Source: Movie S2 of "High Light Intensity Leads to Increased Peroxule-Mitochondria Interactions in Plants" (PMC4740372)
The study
The authors use live confocal imaging of fluorescently labelled organelles in Arabidopsis thaliana seedlings to study how peroxisomes and mitochondria behave when strong light causes oxidative stress.

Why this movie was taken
It follows part of a living cell after 4 min of high light (850 ± 50 µmol m⁻² s⁻¹); a separate movie shows a low-light-grown seedling for comparison. The seedling carries two markers: mitoGFP in mitochondria (green) and YFP-PTS1 in peroxisomes (yellow to orange in the merge, because YFP is picked up in both the green and red channels). Chlorophyll autofluorescence, false-coloured blue, marks the chloroplast. The background appears to be wild type, but the caption does not state it, nor the tissue. Single merged panel, tracked for about 7.5 min; no clock is printed, and the frame interval is not given for this movie. Scale bar 5 µm.

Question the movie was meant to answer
After high light, how do mitochondria, peroxisomes and a chloroplast move and lie relative to one another, and how long does any contact between them last?

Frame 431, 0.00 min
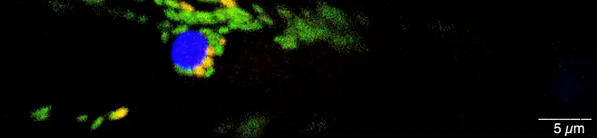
This is the thin cytoplasm of one living plant cell, where a chloroplast, peroxisomes and mitochondria share metabolism. In photorespiration, chloroplasts export glycolate, peroxisomes oxidise it and use catalase to destroy the resulting H2O2, and mitochondria convert the glycine to serine. Strong light can over-reduce photosynthetic electron transport and raise reactive oxygen, so close packing could shorten the path for metabolites and H2O2. Against this, myosin motors on actin normally keep peroxisomes and mitochondria moving, and the movie tests whether contacts outlast that motion.

Four minutes of high light have already passed, and the three organelles lie together. Several round peroxisomes, marked by YFP-PTS1, line one flank of a chloroplast about 3.5 µm wide, with mitoGFP-labelled mitochondria packed among and around them. Signals merge at the chloroplast edge, so any gap is below optical resolution, though this does not prove membrane tethering. The mitochondria are mostly short and crowd into an adjoining band of cytoplasm, while a few lie apart with another peroxisome across a dark region that is probably vacuole. The small chloroplast suggests an epidermal cell, but that is a guess. One frame cannot say whether light built this cluster or whether it will last.

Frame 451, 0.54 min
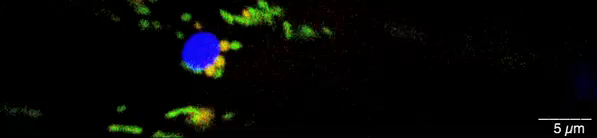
The cell now shows two kinds of encounter. Most mitochondria, and some peroxisomes, stream past, so the cytoplasmic bands on both sides of the chloroplast hold a different arrangement within seconds. This is probably myosin-driven transport along actin, and it shows that high light has not stopped movement generally. One peroxisome flanked by mitochondria touched the chloroplast's upper edge briefly and was gone soon after.

Three peroxisomes on the chloroplast flank instead stay throughout, along with mitochondria beneath it. The chloroplast shifts by about 1 µm and they travel with it, but this is weak evidence for coupling: a second, out-of-focus chloroplast nearly 40 µm ahead shifts in the same direction by a similar amount, so the whole specimen or cytoplasm may be drifting. Staying put while neighbours stream past is the better evidence, although a shared pocket of cytoplasm or actin basket could also hold them. The coupling is not rigid: the mitochondria on the upper flank disperse late in the interval, and the uppermost peroxisome then separates from the other two while still touching the chloroplast, with a mitochondrion on its outer side. Peroxisome–chloroplast contact therefore looks steadier here than many mitochondrial contacts, but half a minute is short.

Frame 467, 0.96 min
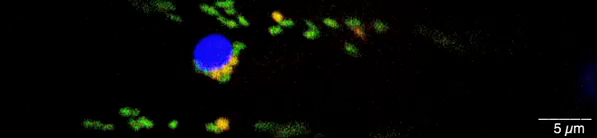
The uppermost peroxisome swaps mitochondrial partners without leaving the chloroplast. It first loses the mitochondrion on its outer side and sits alone on the envelope. A mitochondrion then appears just above it, touching both organelles, and the peroxisome finally slides along the chloroplast edge to rejoin the other two. The contact therefore seems able to move over the surface, as a mobile tether or confinement in a shared sleeve of cytoplasm or actin would allow. A fixed anchor fits less well.

All three peroxisomes have now stayed for nearly a minute, while the chloroplast drifted about another micrometre. The mitochondria beneath the chloroplast and outside the lower two peroxisomes also persist, so mitochondrial residence is mixed: some are held, others only visit. Meanwhile, organelles in the flanking bands are replaced between successive images, too fast to follow individually, and the peroxisomes passing nearby are not captured. Retention is thus selective, though high light has not been shown to cause it.

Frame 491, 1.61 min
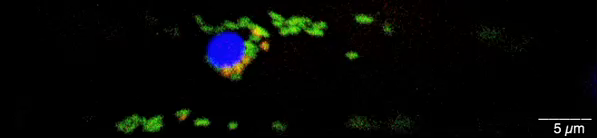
The three resident peroxisomes hold their places and order along the chloroplast for a total of about 1.6 min, moving with it as it drifts roughly another micrometre. The mitochondria beneath the chloroplast and outside the lower two peroxisomes also remain. The mitochondrion that appeared above the uppermost peroxisome now looks like a longer-term partner: it stays at that junction, and from about 1.4 min more mitoGFP-labelled organelles crowd against it.

Passing peroxisomes fare differently. Others reach the chloroplast's far side and upper edge, but neither position stays occupied, so touching the envelope is not enough for retention. They may lack a tether, or lie outside the sheltered pocket.

Late in the interval, a chain of mitochondria drapes over the chloroplast and meets the resident group, with two further peroxisomes close by. The streaming strand has probably swung against this pocket, perhaps along actin, supplying new partners. Whether these arrivals are captured remains open.

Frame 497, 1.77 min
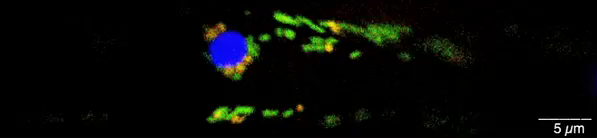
The arrivals were not captured. Within one image step, the mitochondrial chain leaves the top of the chloroplast and the two peroxisomes beside it leave their positions, so meeting the resident group does not by itself lead to retention. The three flank peroxisomes, now together for nearly 1.8 min, keep their order. The mitochondrion at the uppermost peroxisome's junction also stays, as do those beneath, so the coupling withstands the departure of the crowd around it.

One or two peroxisomes now sit against the chloroplast's opposite upper edge with no obvious mitochondrion beside them. They could be newcomers or the displaced pair, since the step is too coarse to tell.

Both flanking bands are again rearranged, with peroxisomes riding among mitochondria, probably in shared actin-guided streams. Yet one mitochondrion well away from the chloroplast barely moves, and its small shift, about 0.3 µm, is in the chloroplast's direction and of much the same size. Slow organelles therefore exist without chloroplast contact, and neither persistence nor a small shared shift can prove tethering, because a slow drift of the whole specimen would give both.

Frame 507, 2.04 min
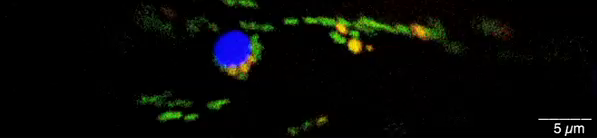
The resident group outlasts another full turnover of its surroundings. All three flank peroxisomes keep their order for just over 2 min, with the mitochondrion at the uppermost one's junction and those beneath, while the chloroplast drifts only a few tenths of a micrometre. This small shift adds little evidence for coupling, but the group's survival beside moving traffic does.

The peroxisomes on the opposite upper edge were only visitors: they leave at the first new image, and that stretch of envelope stays bare. A large peroxisome then sits against the outer side of the junction mitochondrion and is gone by the next image, so touching a resident mitochondrion does not secure retention either. A similar one lies about 8 µm along the upper band at the end, perhaps the same organelle carried off by myosin, but the steps are too coarse to prove it.

No mitochondrion away from the chloroplast clearly holds its place throughout, so the pauses seen earlier there were probably brief.

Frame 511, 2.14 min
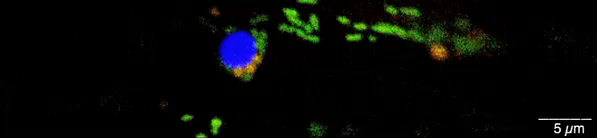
The resident group again moves with the chloroplast. As the chloroplast shifts about 0.5 µm away from its earlier position, the flank peroxisomes, the mitochondrion beneath them and the mitochondria at the upper junction all shift by a similar amount and in the same direction. This fits coupling, or a shared cytoplasmic pocket or actin basket, but it is weak evidence: a second chloroplast far ahead shared the same slow drift while it was in view, so the specimen itself may be creeping. The peroxisomes are packed closely, but all three remain in their row.

The traffic around them turns over in one step. The strand of end-to-end mitochondria gives way to a loose cluster beside the chloroplast and scattered rods farther along, and most mitochondria in the lower band are replaced. The large peroxisome tracked along the upper band has left its place. One peroxisome lies farther out, but it could equally be the one that was already ahead of it. Myosin-driven transport or a moving strand would probably explain this, as would organelles leaving the focal plane.

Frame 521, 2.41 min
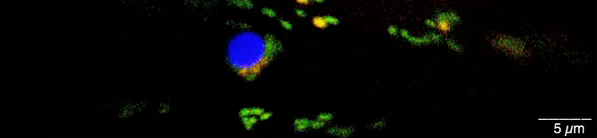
The resident group is carried along yet again: the chloroplast moves about 0.8 µm in two steps in the same direction, and the flank peroxisomes, the mitochondrion beneath them and the mitochondria at the upper junction move with it. Contact has now lasted about 2.4 min. Coupling or a shared cytoplasmic pocket or actin basket would explain this, but repeating so small a shift adds little, because slow drift of the specimen would move them together too. By the end, the mitoGFP mass at the junction spreads farther outward, either because its mitochondria rearranged or because they left focus.

The streams renew at both new images. Two peroxisomes, or one elongated one, appear in the upper band end to end with a mitochondrion; next, a single round peroxisome lies near there with a mitochondrion on its other side. Peroxisome–mitochondrion pairing therefore also occurs away from the chloroplast, probably on shared actin tracks, and does not by itself indicate a three-way complex. New mitochondria gather below the chloroplast but remain about 3 µm from the resident group, so none joins it.

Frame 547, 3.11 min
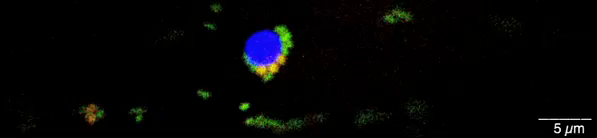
The resident complex stays intact while its mitochondrial part is remodelled. As the chloroplast drifts about 1.7 µm, three peroxisomes and the mitochondrion beneath them travel with it, extending contact to about 3.1 min. The peroxisomes separate clearly again from 2.87 min, still in a row, so their earlier blurring was probably defocus rather than loss.

At the upper junction, the mitoGFP mass shrinks to one compact mitochondrion, then within one step becomes a long, lobed layer along the chloroplast flank. The peroxisomes were already sharp just before, so focus alone is unlikely to explain this. More mitochondria probably joined, or a hidden one moved into the plane. Mitochondrial signal also hugs the opposite lower edge of the chloroplast over the last few images.

Selectivity persists: a peroxisome near the junction and a mitochondrion at the far upper edge are each gone by the next image. The upper stream nearly empties, probably as myosin-driven traffic moves on, yet the complex remains.

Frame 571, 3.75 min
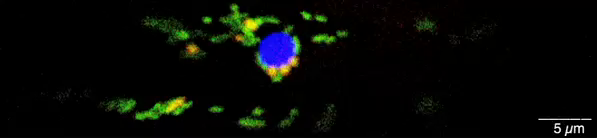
The complex sheds most of its upper mitochondria but keeps its peroxisomes. The mitochondrial layer on the upper flank first spreads into a branched cluster reaching over the chloroplast's top. At 3.43 min, that cluster meets passing mitochondria and one or two peroxisomes. It then shrinks to a lobe and, by 3.64 min, to a thin layer against the envelope, still there at 3.75 min. The outer mitochondria were probably pulled away with the stream, while the innermost stayed in contact, although some may have left focus.

The three flank peroxisomes keep their order while travelling about 1.3 µm with the chloroplast, bringing contact to about 3.75 min. The mitochondrion beneath them and the mitochondrial signal along the opposite lower edge travel too, so the latter now looks like a resident.

Passing peroxisomes are again not captured: an elongated one near the opposite upper edge is gone one step later. A new mitochondrial cluster carrying two peroxisomes then reaches that side; its retention is still open.

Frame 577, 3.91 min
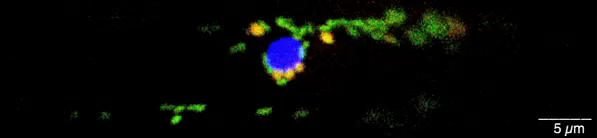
The new mitochondrial cluster and its two peroxisomes were not retained as a group. By 3.88 min it has left the chloroplast's upper side, where a peroxisome paired with a mitochondrion sits about 1 µm clear of the envelope. It could be one of the two or another arrival. A branched mitochondrion now touches the chloroplast's top, and a long, dense strand of mitochondria with several peroxisomes fills the far side of the upper band, which held only scattered mitochondria. The cluster may have been carried past the chloroplast by myosin-driven streaming, but one coarse step cannot show its route.

The resident complex again travels with the chloroplast, which moves about 0.8 µm. The three flank peroxisomes keep their order, extending contact to about 3.9 min, although the uppermost is slightly more separated. The mitochondrion beneath and the signal along the opposite lower edge also persist, supporting residency there. The upper-flank mitochondrial layer thins further and overlaps the chloroplast, perhaps because it slid over the surface or tilted partly out of focus.

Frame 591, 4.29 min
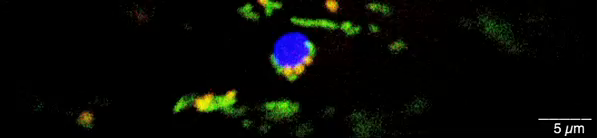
The resident complex keeps its mitochondria as well as its peroxisomes through two more encounters with the stream. The branched mitochondrion leaves the chloroplast's top first. A short mitochondrion then touches the opposite upper edge, with an elongated peroxisome against its outer side, and both are gone by 4.23 min. At that point a mitochondrial cluster lies on the upper flank and merges with the resident layer there, but one image later only a compact, curved mitochondrion remains. Passing mitochondria can therefore touch a resident without joining it for long or stripping it away. The layer's earlier thinning was probably a change of shape or tilt rather than gradual loss.

The three peroxisomes keep their order for about 4.3 min and travel some 0.7 µm with the chloroplast, as do the mitochondrion beneath them and the one along the opposite lower edge. Peroxisomes and mitochondria also crowd together in the lower band, well away from the chloroplast, so such clustering does not require it.

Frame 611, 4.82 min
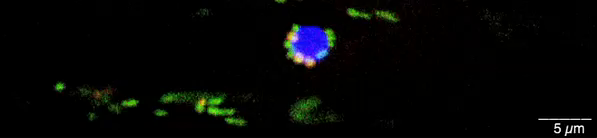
The resident complex has swung around the chloroplast. It held its arrangement until 4.63 min, but by 4.74 min three peroxisomes in a row lie on the opposite lower flank, roughly 70° further round. The mitochondria follow the same turn: the upper-flank signal now lies lower on its side, the mitochondrion outside the peroxisomes is still outside them, and another sits at the opposite upper edge. This probably means that the chloroplast rolled with its partners, which would favour coupling around the envelope. However, the round chloroplast has no landmark, so a rotating cytoplasmic sleeve, or exchange during the coarse step, remains possible.

The arrangement is not rigid. By 4.82 min, the leading peroxisome has parted from the other two, with mitochondrial signal between them, yet all three touch the chloroplast, which has moved almost 2 µm overall. If these are the same peroxisomes, contact has lasted about 4.8 min. A mitochondrial cluster reaching the chloroplast's upper edge during this shift is gone one image later, so passing mitochondria still mostly move on.

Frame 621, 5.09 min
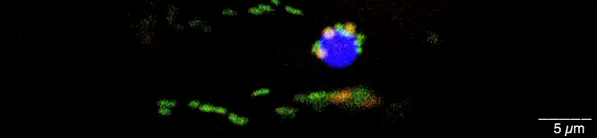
The resident complex keeps moving round the chloroplast in the same sense as before. The three peroxisomes pass from its lower flank to the side and then, by 5.09 min, spread over its top, while the chloroplast travels nearly 3 µm. Mitochondria lie between neighbouring peroxisomes and just ahead of the leading one in both new images, so the sequence looks conserved. If these are the same organelles, peroxisome contact has lasted about 5.1 min.

Simple rigid rolling now fits less well. The two touching peroxisomes have separated to about 2 µm, and the leading one travels about 100° round, the last under 80°. They probably slide along the envelope within a moving actin or cytoplasmic sleeve, perhaps as the chloroplast also rolls.

Some mitochondria seem less firmly held: one on the far side is partly peeled outward at 4.96 min, and the lower edge becomes bare, through loss or defocus. Below, a new mitochondrial strand with peroxisomes stays about 2 µm clear of the chloroplast. One mitochondrion in that lower band does not move at all, so the specimen is still and the chloroplast's travel is real.

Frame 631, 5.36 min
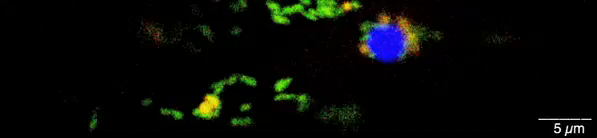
The chloroplast makes its longest excursion yet, nearly 5 µm in two steps, and stays ringed by peroxisomes and mitochondria. The still mitochondrion in the lower band has not moved, so the specimen is not drifting. This strengthens the case for co-transport, whether by tethering or within a shared actin or cytoplasmic sleeve. At 5.28 min, one peroxisome remains at the trailing lower edge while two sit together on the leading side and the top is bare of peroxisomes. If these are the same three, the front pair slid further round in the same sense.

By 5.36 min the envelope carries at least four peroxisomes, on its top, leading side and trailing edge, with mitochondria among them. The extra ones probably rolled in from above or below the focal plane, but capture is possible. The fixed trio in earlier notes is therefore less secure: peroxisome contact has persisted for about 5.4 min, but individual identities are uncertain.

In the lower band, two peroxisomes embedded among mitochondria shift about 3 µm the opposite way, if they are the same pair. A dense mitochondrial strand carrying a peroxisome fills the upper band but remains over 2 µm clear of the chloroplast.

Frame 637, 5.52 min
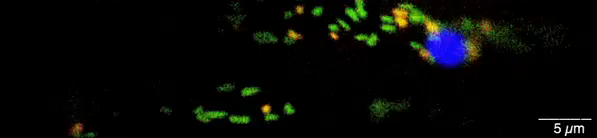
The chloroplast makes its largest jump so far, nearly 6 µm in one image step, and still carries peroxisomes on its surface. The still mitochondrion in the lower band keeps its place, so the cell moved the chloroplast rather than the specimen shifting. A jump this large points to active transport, probably actin-based, and makes chance co-location unlikely. It still cannot separate tethering from a shared moving sleeve of cytoplasm.

The attached set is rearranged. One peroxisome stays on the leading side and one at the trailing lower edge, the latter flanked by mitochondria, with the outer one pointing backward as if towed. A third now sits on the upper trailing flank, perhaps the one previously on top. Another lies about 2 µm clear of the leading upper side; if it was the fourth, it detached, so lasting capture of extra peroxisomes is not supported. Some peroxisome contact has lasted about 5.5 min.

The upper stream, now short separate mitochondria and several peroxisomes, reaches the complex: mitochondria link a peroxisome pair to the upper resident. Whether this link holds is open.

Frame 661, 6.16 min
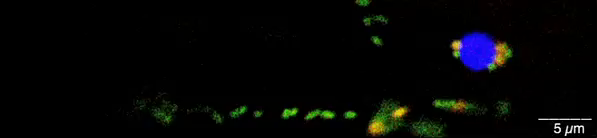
The link with the upper stream breaks within one image step: the passing mitochondria and their peroxisomes separate from the complex, and no peroxisome remains on the chloroplast's upper trailing flank. That peroxisome may have been pulled off, slid round the envelope or left focus.

By 5.62 min the complex has three peroxisomes, two on the leading side and one trailing, and this set persists to 6.16 min as the chloroplast travels about 3 µm, more slowly than before. Some peroxisome contact has now lasted about 6.2 min. A mitochondrion beside the trailing peroxisome, one below the leading pair and one outside it also persist, while a looser fan of mitochondria at the front disperses by 5.84 min. A mitochondrion on top at 6.05 min is gone at 6.16 min.

The trailing peroxisome and its mitochondrion slide upward together by roughly 40°, but the leading pair barely shifts. Rigid chloroplast rolling therefore fits poorly; mobile contacts or a flowing cytoplasmic sleeve fit better. The lower band refills with mitochondria and peroxisomes, probably by streaming, but stays separate.

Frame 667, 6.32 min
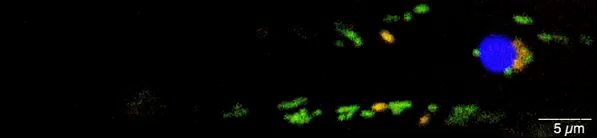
The complex loses the peroxisome from its trailing side but keeps the mitochondrion that had slid round the envelope with it, so that peroxisome–mitochondrion pair separates while the mitochondrion stays on the chloroplast. This happens in a single image step, in which the chloroplast advances about 2 µm with its leading peroxisomes, the mitochondrion outside them and the one below.

The leading peroxisome group also widens from about 2 to 3 µm and now seems to contain three bodies. The trailing peroxisome may have travelled over or under the chloroplast to join it, or a hidden one may have come into focus as the group turned. Alternatively, the trailing one detached: a lone peroxisome now lies about 9 µm behind in the upper band, but the step is too coarse to identify it. Peroxisome contact on the leading side brings the total to about 6.3 min.

Streaming probably refills the upper band, where one mitochondrion passes within about 2 µm of the chloroplast without touching it.

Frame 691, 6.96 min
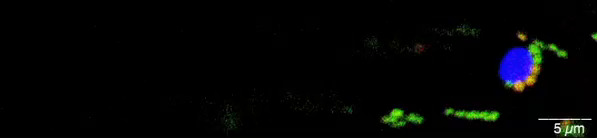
The complex keeps three peroxisomes while turning slowly with the chloroplast, which moves only about 2.4 µm. By 6.64 min, the blurred leading group resolves into three touching bodies, and this row then slides about 30° from the leading side toward the underside. The mitochondrion below it keeps its place beside the lowest peroxisome through a similar turn, which fits rolling of the chloroplast with attached partners or a rotating cytoplasmic sleeve. Some peroxisome contact now spans about 7 min.

Mitochondrial contacts change faster. The one on the trailing side stays to 6.64 min; another sits at the top at 6.86 min, perhaps the same one after sliding, and is gone at 6.96 min. A mitochondrial cluster reaching the chloroplast, and a fourth peroxisome on its upper flank, are both seen only at 6.75 min, so capture again fails. Mitochondrial signal persists on the upper leading flank, however, and now continues into an outward chain, with a peroxisome lying about 1 µm clear of the chloroplast. Both bands thin as traffic probably streams onward or leaves focus.

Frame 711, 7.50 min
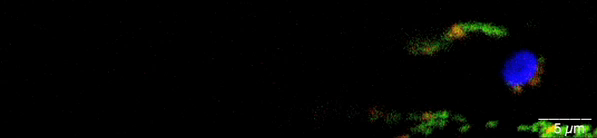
The complex ends the movie with its three peroxisomes still in a row on the chloroplast's leading-lower flank, so some peroxisome contact spans about 7.5 min, though individual identities are not secure throughout. The chloroplast barely moves, so this interval tests retention against passing traffic rather than co-transport. All three peroxisomes fade together at 7.50 min, and the chloroplast itself dims and looks smaller, so defocus is likelier than detachment.

Mitochondrial contacts are again more changeable. The layer on the upper leading flank peels outward by 7.15 min and bares the uppermost peroxisome, while the mitochondrion beside the lowest one stays until at least 7.42 min. Passing peroxisomes are still not captured: two ride with mitochondria about 1 µm clear of the upper edge at 7.15 min and are gone one image later, and a mitochondrial cluster carrying a peroxisome meets the upper trailing edge at 7.42 min and has left by the last image, probably carried on by streaming.

Contact with passing traffic therefore remains brief to the end, while the resident peroxisomes stay. One cell after high light cannot by itself show that high light caused this retention.

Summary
In photorespiration, chloroplasts, peroxisomes and mitochondria exchange metabolites, and peroxisomal catalase destroys the H2O2 produced. Here, a small chloroplast carried a group of peroxisomes and mitochondria about 32 µm through a living cell, while other organelles streamed past, probably driven by myosin on actin.

From 0 to 4.6 min, three peroxisomes kept a row on one flank, with mitochondria beneath and beside them, as the chloroplast drifted about 10 µm. A second chloroplast far ahead shared this slow drift while in view, so part may be movement of the specimen. From 4.7 to 5.1 min the group swung around the chloroplast. The chloroplast then travelled faster, including nearly 6 µm in one step by 5.52 min, and still carried partners. At least four peroxisomes touched it at 5.36 min; three were in place from 5.62 to 6.16 min. After further rearrangement, three lay on the leading-lower flank until 7.50 min, when they and the chloroplast dimmed, probably through defocus. Mitochondria exchanged more often, and most passing organelles left within one image step. Tethering or a shared cytoplasmic or actin sleeve could explain this co-transport.

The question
The movie answers partly. Some peroxisomes stay against the chloroplast throughout (0.00, 2.04, 3.91, 5.36 and 7.50 min). The same three probably stayed for about 4.6 min; later identities are uncertain. Some mitochondria remain for minutes beside these peroxisomes, but many contacts last one image step. Passing clusters, such as those near the chloroplast at 3.91 min, move on.

The clock is uncertain. These notes cover only the last 40% of the recording. If its stated 7.5 min covers all of it, as the image intervals of the companion movies suggest, this stretch lasts about 3 min. Three peroxisomes are already attached in the very first image, with little mitoGFP beside the chloroplast; mitochondria gather later. Contact therefore spans the whole recording, at least 7.5 min at optical resolution, and its full duration is unknown.

In the 2-min low-light movie, one chloroplast shed all its several peroxisomes in about half a minute, but another kept some peroxisome contact for more than 1.5 min, and mitochondria stayed beside a third. Low light thus does not abolish contact, and this short comparison cannot show that high light caused or prolonged it.

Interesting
First, partners shift around the envelope, together by about 70° at 4.7 min but unequally at 5.6–6.2 min. Contacts may be mobile, or the chloroplast may roll within a moving sleeve. I am moderately sure of the rearrangement, but not of its mechanism. Fast 3D imaging with a photoconverted envelope patch and labelled actin would separate these.

Second, resident peroxisomes persist while visitors leave, even after apparent contact. Residents may carry tethers or occupy a sheltered pocket. In other work, optical tweezers found chloroplast-associated peroxisomes harder to trap and move than free ones (PMC4809892). Pulling photoconverted residents and touching visitors in the same cell would show whether this holds here; electron tomography could look for tethers.

Third, the chloroplast moves much faster between about 4.6 and 6.4 min. This is real transport: a mitochondrion in the lower band held its place from 4.6 to 5.9 min. The largest step implies at least 0.7 µm/s, or nearly 2 µm/s if the recording lasts 7.5 min in all. Mitochondria, peroxisomes and a cytosol tracer averaged 0.6–1.5 µm/s in tobacco-relative cells (PMC4591342), so carriage by streaming is probably the simpler explanation. Light avoidance, which in other work depends on phototropin and chloroplast-associated actin, remains possible. Compare *phot2* and *chup1* mutants, myosin mutants and low-light cells, with reduced blue laser exposure.

